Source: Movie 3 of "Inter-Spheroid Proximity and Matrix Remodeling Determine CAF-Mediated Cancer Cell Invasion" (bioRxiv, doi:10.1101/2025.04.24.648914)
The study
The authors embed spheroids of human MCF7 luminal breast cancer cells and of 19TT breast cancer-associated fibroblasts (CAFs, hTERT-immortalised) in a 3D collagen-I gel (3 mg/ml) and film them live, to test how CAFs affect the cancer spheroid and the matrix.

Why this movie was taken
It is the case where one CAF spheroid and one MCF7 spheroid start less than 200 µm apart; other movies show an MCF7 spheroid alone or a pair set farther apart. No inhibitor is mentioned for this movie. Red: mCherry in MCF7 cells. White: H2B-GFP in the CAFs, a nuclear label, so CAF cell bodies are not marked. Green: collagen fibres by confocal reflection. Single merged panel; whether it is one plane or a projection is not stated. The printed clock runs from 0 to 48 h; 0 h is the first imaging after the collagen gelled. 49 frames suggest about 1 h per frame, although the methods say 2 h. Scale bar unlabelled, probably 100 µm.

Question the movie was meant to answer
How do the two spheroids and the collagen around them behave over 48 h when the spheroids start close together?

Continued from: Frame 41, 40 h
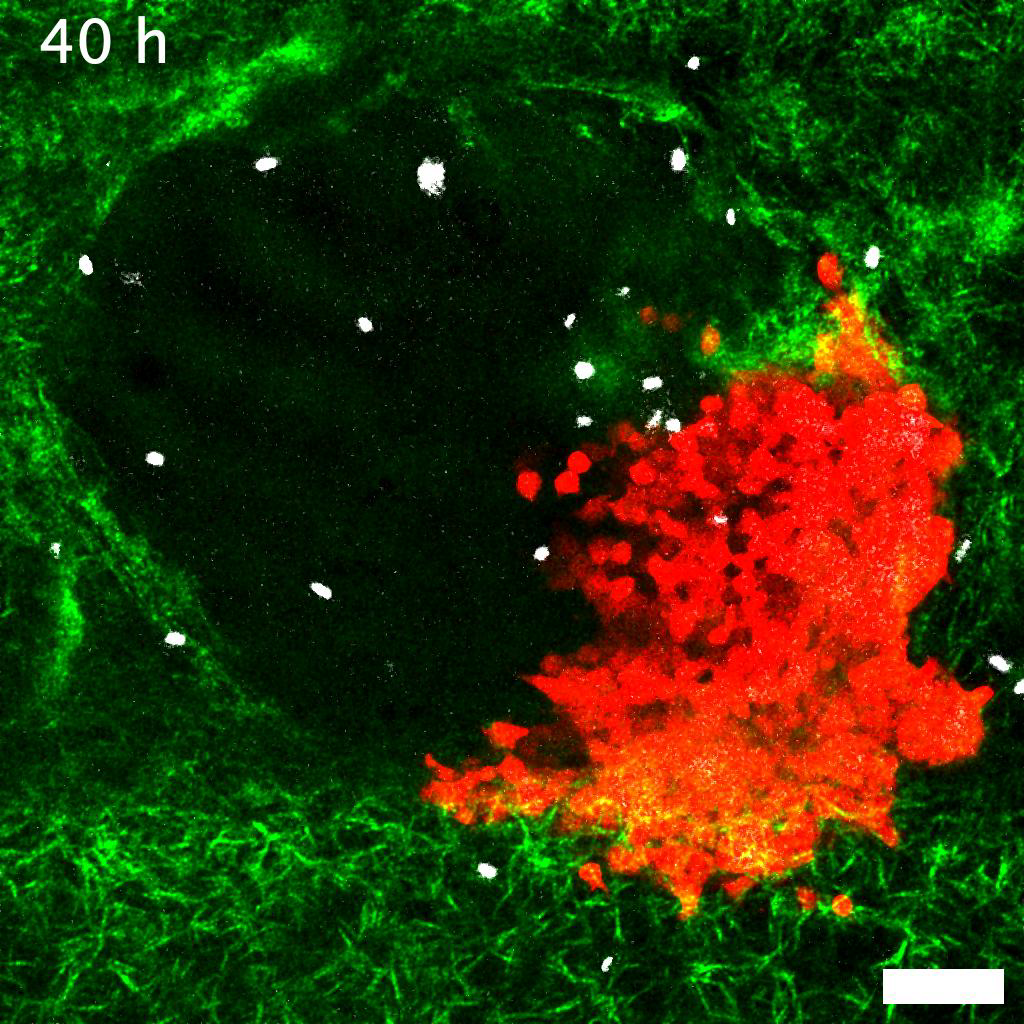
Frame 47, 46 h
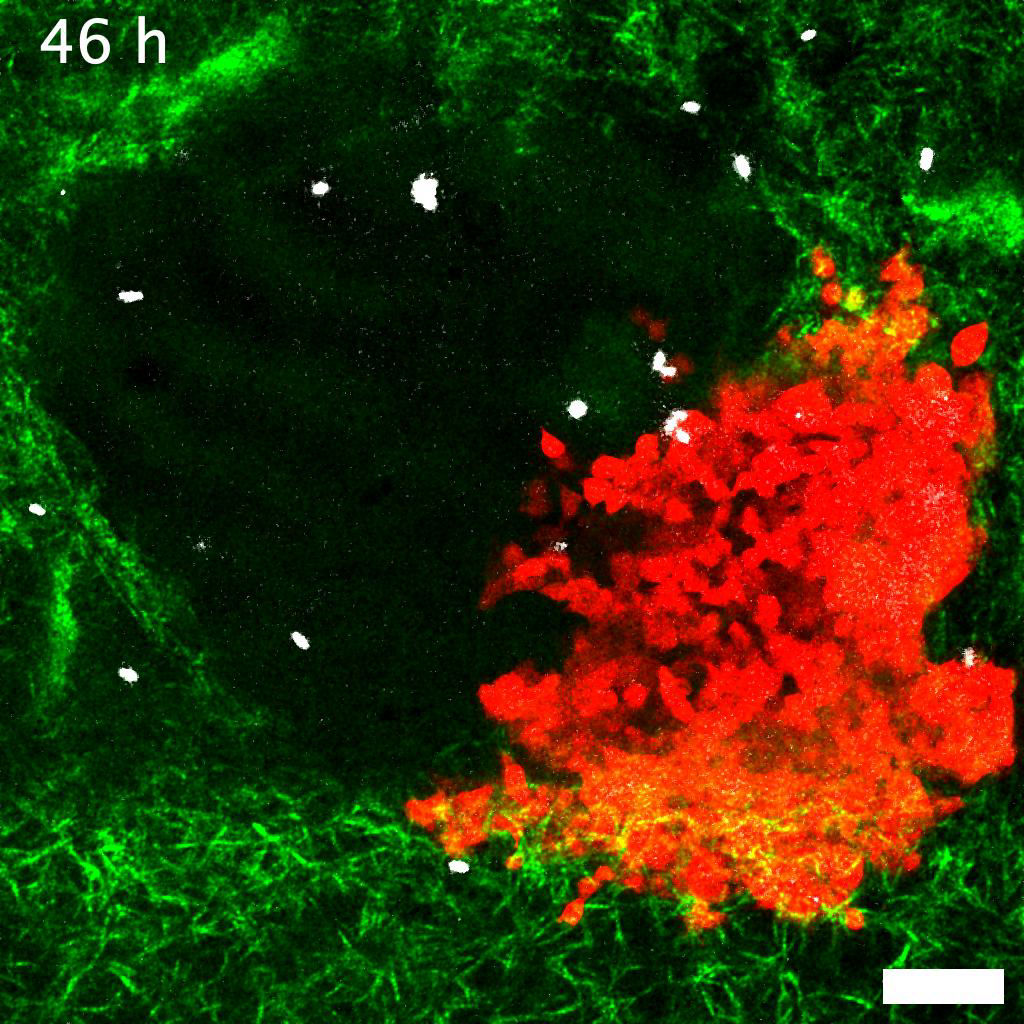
The MCF7 tissue now expands on nearly all sides while the CAFs continue as scattered crawlers, so the slow phase looks more like cancer-cell spreading than bulk hauling. At the upper corner of its far flank, an MCF7 cell points outward by 43 h, narrows its attachment, and lies free as a spindle in collagen by 46 h. A CAF climbs that flank at roughly 25 µm/h but stays some distance behind, so cueing is possible but contact-led escape is not shown.

Toward the cavity, strands and lobes push out about 40–60 µm, and several rounded cells become elongated or rejoin chains. My reading of lost cohesion was therefore too strong: these cells can still adhere and spread, probably on an unseen surface.

The upper rim bundle fades by 43 h with CAFs beside it, and the tumour's dense collagen patch dwindles as MCF7 cells occupy it. Proteolysis, pulling or focus could contribute. Below, buds advance roughly 30 µm through largely unmoved fibres.

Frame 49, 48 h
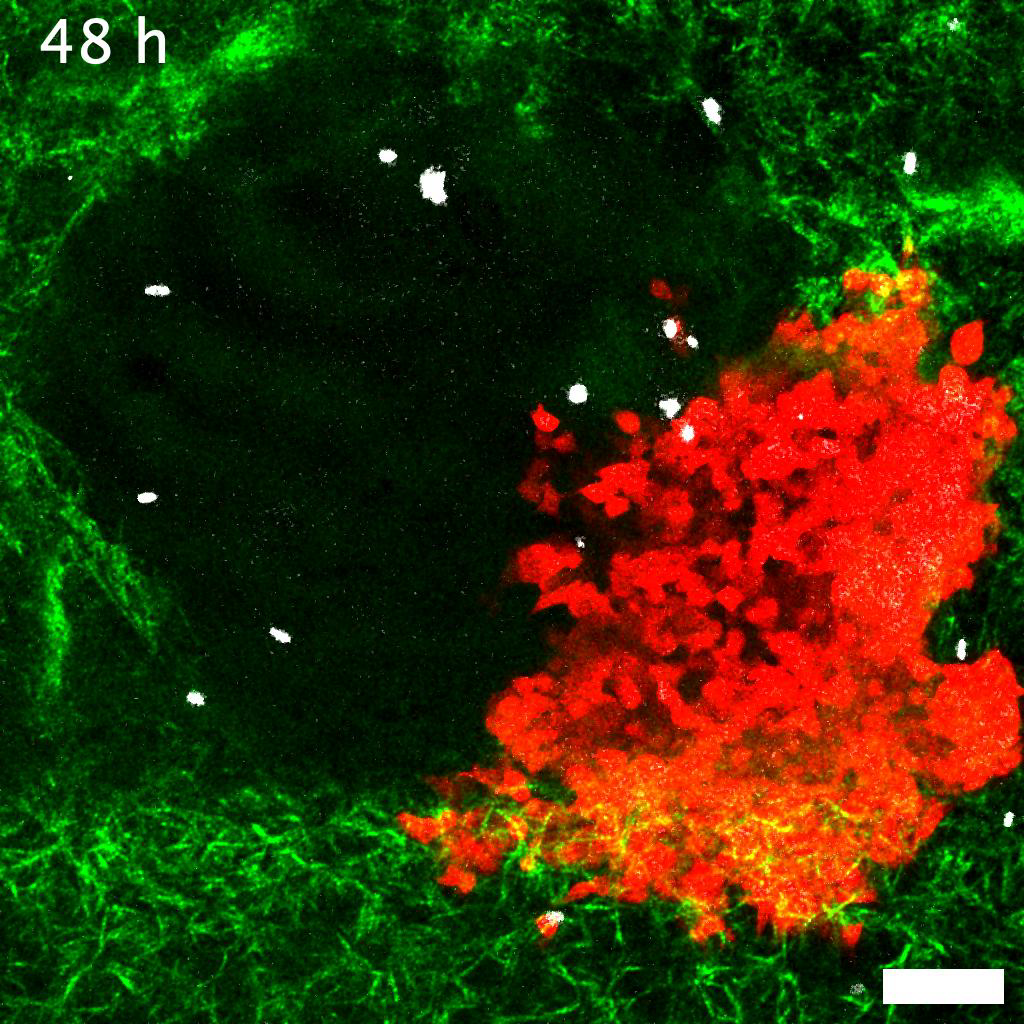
By the end, the tumour keeps spreading at its earlier pace while single CAFs act locally. A CAF below the tumour travels roughly 90 µm in 2 h and reaches an MCF7 bud at 48 h, when its tip cell first appears separate and lies about 20 µm farther out. CAF pulling or guidance is plausible, but the bud already pointed outward and depth is uncertain. On the cavity side, two CAF nuclei and dim MCF7 pieces move outward together, as if attached or sharing a surface.

MCF7 tissue still gains about 5,000 µm² per hour, as over the previous 6 h, mostly along the upper far flank and the cavity floor; the far lobe reaches the edge of view. Cavity-side strands mostly reshape, with almost no net gain there. The escaped spindle rounds at 47 h and re-elongates without travelling. Collagen brightens at the upper tip, suggesting local pulling or a focal change.

CAFs at the distant wall re-enter the cavity, so their crawling is not simply outward. Overall, close pairing led from shared hauling, through apparent matrix rupture, to a loosened, spreading tumour. The MCF7 outline grew about fivefold in area, against about 2.7-fold for MCF7 alone and 2.6-fold for the far pair. That fits a boost from nearby CAFs, but these are single examples with different starting sizes.

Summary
CAFs and MCF7 cells are mechanically coupled through collagen: contractile CAFs pull the fibres, and the fibres pull the tumour. By 6 h, CAFs have made nearby collagen radial and stretched the compact MCF7 spheroid toward themselves. The first CAF nucleus reaches the tumour by 8 h, and buds appear from about 9 h, mainly away from the CAFs. The tumour is most stretched at 14 h. Between 13 and 20 h collagen supports disappear, a cavity opens, and the CAF–collagen mass recoils toward the tumour and upper matrix, probably by rupture, perhaps after proteolytic weakening. Single CAFs leave the cluster increasingly from 12 h. The CAF–collagen mass splits at 24–26 h, and the remaining CAFs scatter, many across the fibre-free cavity. The last upper bridge is largely lost by 38 h.

The tumour's outline grows throughout, without a clear jump at any rupture, and fastest after 36 h. Cavity-facing MCF7 cells round up by 40 h, then some elongate or rejoin chains by 46 h. Where collagen persists, pointed buds advance, and one cell escapes by 46 h. By 48 h the MCF7 tissue is about 650 µm at its longest, against roughly 220 µm at the start, and its projected area has grown about fivefold.

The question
Largely answered for what happens, less for why. Close spheroids first pull together through aligned collagen (0–12 h). The matrix then opens into a large cavity as the CAF cluster breaks up (13–28 h), and the MCF7 spheroid becomes a loose, budding, spreading mass (28–48 h). The 0, 12, 28 and 48 h frames show this sequence clearly.

The companion movies help with cause. MCF7 alone is barely elongated, keeps its collagen intact and grows about 2.7-fold in area; the far pair grows about 2.6-fold and is not pulled into a spindle. Strong stretching therefore goes with proximity, and faster spreading probably does too. The far pair also opens a cavity around its CAFs, plainest from 24 to 30 h, so cavities come from CAF activity and do not require a nearby tumour. With the MMP inhibitor batimastat, a close pair still tears a smaller gap, so contraction can open the matrix without MMPs; in other work CAFs widen matrix gaps in the same way [PMC5640679]. MMPs may still help enlarge the cavity. Each condition is a single example with a different starting size, and none separates contact from soluble signals; that needs replicates and contractility inhibitors.

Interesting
1. The lobe on the cavity floor advances at about 15 µm/h while a CAF nucleus sits at its tip (25–28 h), slows to about 4 µm/h after the CAF leaves (28–34 h), and steps forward about 17 µm as another CAF passes (35–36 h). CAFs may lead MCF7 cells locally and briefly, though the lobe also creeps without them, and CAFs may simply visit an advancing edge. Confidence: moderate for the association, low for cause. Test: label CAF membranes, and ablate the tip CAF by laser.

2. MCF7 cells expand over or through the lower collagen while fibres there remain visible and largely unmoved (40–48 h). This could mean invasion with little matrix removal, or cells overlying fibres at another depth. Confidence: moderate for persistence, low for mechanism. Test: z-stacks, a cleaved-collagen stain and MMP inhibition.

3. MCF7 buds first form mainly away from the CAFs (9–12 h), before CAF nuclei are seen there. The far pair buds at about the same time with no CAF nearby, whereas MCF7 alone sprouts later and less. Budding is therefore at least partly intrinsic, and soluble factors or strain may strengthen it. Confidence: moderate for location, low for trigger. Test: CAF-conditioned medium, mechanical stretch without CAFs, and ROCK inhibition, on size-matched spheroids.

